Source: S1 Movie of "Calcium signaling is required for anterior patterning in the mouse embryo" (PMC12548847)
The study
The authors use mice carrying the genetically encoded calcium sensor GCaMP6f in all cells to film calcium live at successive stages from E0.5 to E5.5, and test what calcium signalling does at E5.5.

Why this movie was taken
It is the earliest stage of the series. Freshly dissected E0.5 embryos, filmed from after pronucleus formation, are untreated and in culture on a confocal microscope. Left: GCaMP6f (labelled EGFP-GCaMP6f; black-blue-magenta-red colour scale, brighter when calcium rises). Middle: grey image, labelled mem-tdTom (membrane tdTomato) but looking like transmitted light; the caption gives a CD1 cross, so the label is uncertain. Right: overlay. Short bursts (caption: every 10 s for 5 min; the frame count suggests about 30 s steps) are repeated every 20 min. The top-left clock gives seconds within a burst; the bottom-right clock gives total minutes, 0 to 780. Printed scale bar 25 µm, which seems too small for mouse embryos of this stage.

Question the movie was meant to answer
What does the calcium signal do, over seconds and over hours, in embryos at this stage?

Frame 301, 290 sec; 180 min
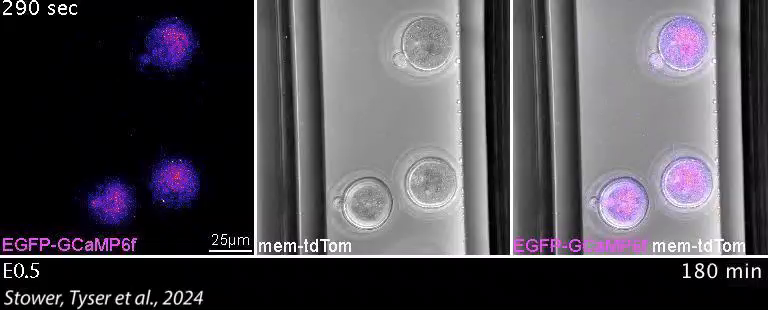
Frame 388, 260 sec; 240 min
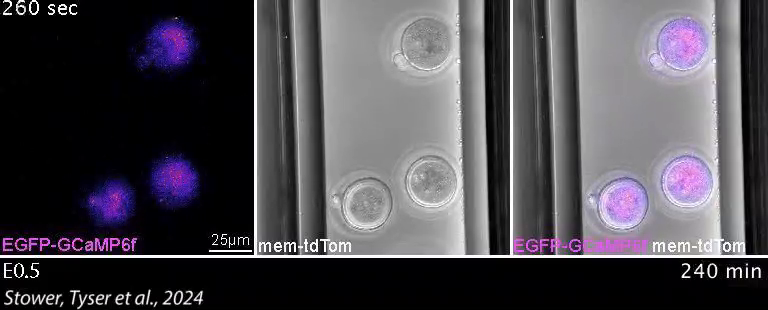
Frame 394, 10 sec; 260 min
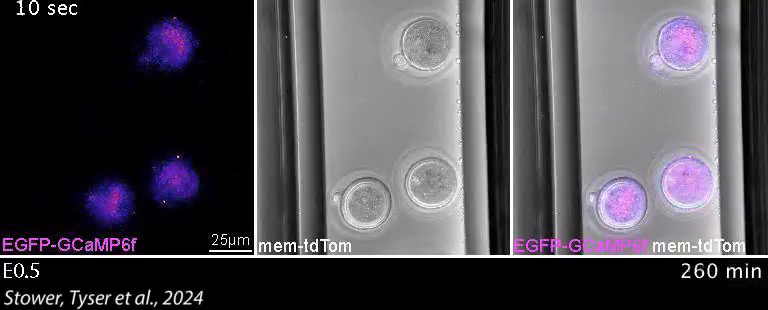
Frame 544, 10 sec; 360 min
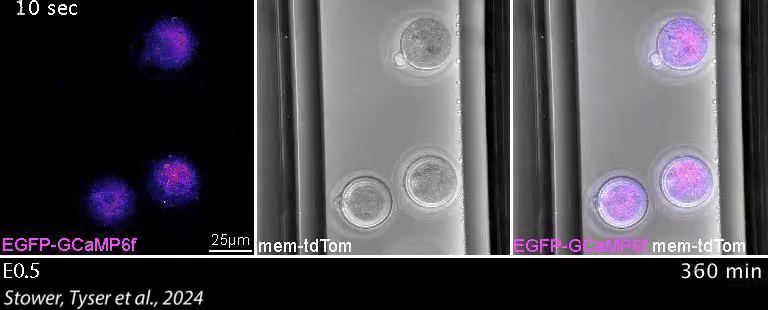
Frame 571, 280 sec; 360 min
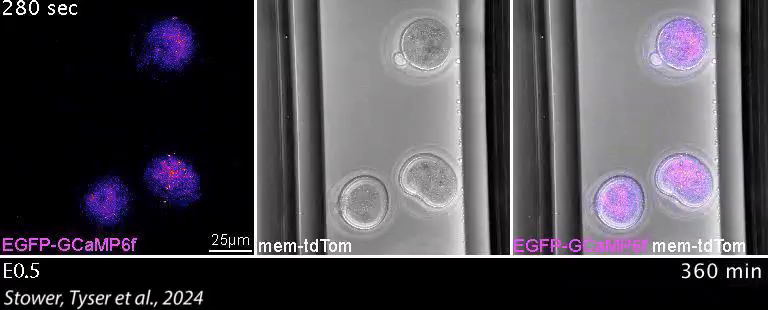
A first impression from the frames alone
A single whole-cell calcium spike in one uncleaved zygote about two hours before its furrow. Seen, with the values measured in the earlier notes: GCaMP6f rises about 2.4-fold on the display scale out to the rim in one image stamped 290 sec, then is below baseline in the next, while the other zygotes change by only about 2%. The contact sheets show only the flanking images. Known: transients can follow nuclear envelope breakdown in mouse first mitosis, which lasts about 90 to 120 min, so the timing could suit mitotic entry. Inference: three readings compete: a mitotic transient, an isolated interphase event, or one of several missed spikes, since bursts cover only about a quarter of the time. It is one event in one cell.

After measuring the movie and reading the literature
Missed calcium spike as one zygote nears division
One of three fertilised mouse eggs flashed with calcium across the whole cell about two hours before it split in two, most likely the known calcium pulse of the first mitosis, although the paper states that no calcium pulse was seen at this stage.

The key test cannot be run on this movie: no chromatin or envelope marker shows when the pronuclei dissolved, and about three quarters of the time was not filmed. What follows rests on one event in 1 of 3 zygotes.

Mouse embryos stop the calcium spiking of fertilisation around pronucleus formation, and a short series of transients is reported after envelope breakdown in the first mitosis (review). Stower, Tyser et al. state that no transient was seen in any of five E0.5 embryos and cite S1 Movie.

The movie shows one. At frame 391 the right zygote alone brightens to its rim: 1.68-fold in panel brightness, about 51 robust SD, or about 2.4-fold after approximate inversion of the colours, while its neighbours change by 4-6%. Nothing else in the kept frames resembles it. It follows the cell outline, and the transmitted picture barely changes by the next kept frame, which argues against focus or frame faults.

The first reader's timing needs correcting. Image bursts begin at every thirtieth frame, and 391 is the first image of the 260-minute burst although its clock still reads 290 s of the 240-minute burst. The rise was not filmed; the fall took at most three frames.

For a mitotic transient: the cell is furrowing about 105-120 minutes later, against published medians of 96 and 111 minutes from envelope breakdown to anaphase; and the two other zygotes turn smooth-centred 120 and 100 minutes before they appear cleaved, which predicts 260-280 minutes for this cell. Its cytoplasm also moves more in this burst than in any other of 70 uncleaved cell-bursts by mean.

Against it: the spiking cell's own texture change is weak and not sustained; neither other zygote shows a spike; and neither shows raised movement at its supposed envelope breakdown, so the movement may follow calcium rather than mark that step. Interior correlation showed no step. The lower signal after the spike could be focus or compression.

I give about 65% to the known first-mitosis transient and about 22% to an isolated or stress-related event. The cause is untested. The comparable E1.5 movie has no such event.

The biology is a new instance of a known kind. What is worth passing on is that the paper's zero count at E0.5 conflicts with the movie it cites. That these zygotes are among the five is inferred, since text and legend name different crosses, and S1 Table could not be checked.

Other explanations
(a) Isolated interphase Ca2+ event, or response to dissection, medium (KSR:CMRL) or laser, with chance timing. For: 1 event in 1 of 3 cells, PNEBD unproven. Against: falls in the 20-min burst that the other cells' lag predicts. ~0.22. 
(b) Train of late fertilisation-type spikes mostly lost in the gaps. For: gaps ~15 min. Against: no other event in the kept frames of 3 cells; sperm-induced spiking in mouse stops around pronucleus formation. A short mitotic train belongs to the main reading. ~0.08. 
(c) Acquisition, codec or rendering fault. For: burst-first image, apparently a codec refresh frame; only display video available, and motion was measured on the same compressed video. Against: 1 cell only, follows its sharp outline, the other burst-first images normal, raised movement in a separate panel. ~0.04. 
(d) Focus or stage jump. Every burst starts with one, but no other gives a comparable rise, and 391 and 394 share the same transmitted picture. ~0.01. 
A caveat for all: Methods describe GCaMP6f from the sire crossed with mT/mG or CD1 females; how much of the E0.5 baseline is sensor rather than autofluorescence is untested. A 2.4-fold brief rise is hard to get from autofluorescence (inference).

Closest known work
Nearest opened, PMC11442298 (review; opened): a short series of Ca2+ transients in the first mitosis of the mouse embryo, stimulated shortly after nuclear envelope breakdown, thought to come from PLC-zeta released from pronuclei (citing Kono et al.). Same: stage and timing. Differs: no GCaMP; here one event, envelope breakdown not seen. 
PMC8713988 (opened): says calcium transients frequently coincide with PNEBD (citing Day 2000, Kono 1996, Larman 2004, Marangos 2003, Tombes 1992); BAPTA blocked PNEBD and division; PNEBD goes with sharp rises in cytoplasmic speed. Differs: no Ca2+ trace in the passages I read. 
PMC5575289 (opened): first-mitosis durations only. 
PMC2120737 (Kono 1996) and PMC2289470 (Tombes 1992): tried, not in the open collection, so the primary traces are unread. 
LEFT AS NEW: a conflict between the paper's zero count and its own cited movie, and one spike followed by raised cytoplasmic movement in the same cell.

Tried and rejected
Rejected: that the spike ends the 240-min burst and rises and falls within one image (it opens the 260-min burst; onset unseen). Rejected: stage-wide flash, focus jump, background change. No change in cell radius at the spike (median edge radius 24.0-24.6 px around it). Burst-to-burst interior correlation failed as a PNEBD detector in all 3 cells. Mid-scale contrast worked in 2 cells and was inconclusive in the spiking cell. Movement was not raised at the supposed PNEBD of the other 2 cells. S2 rise at frames 811-845 rejected as background haze. S4/S7 scan not counted. Not run or not possible: unsampled frames 389-393, raw microscope data, S1 Table. By the same clock lag, cleavages that look complete within 30 s in the stills fall across the unfilmed gap.

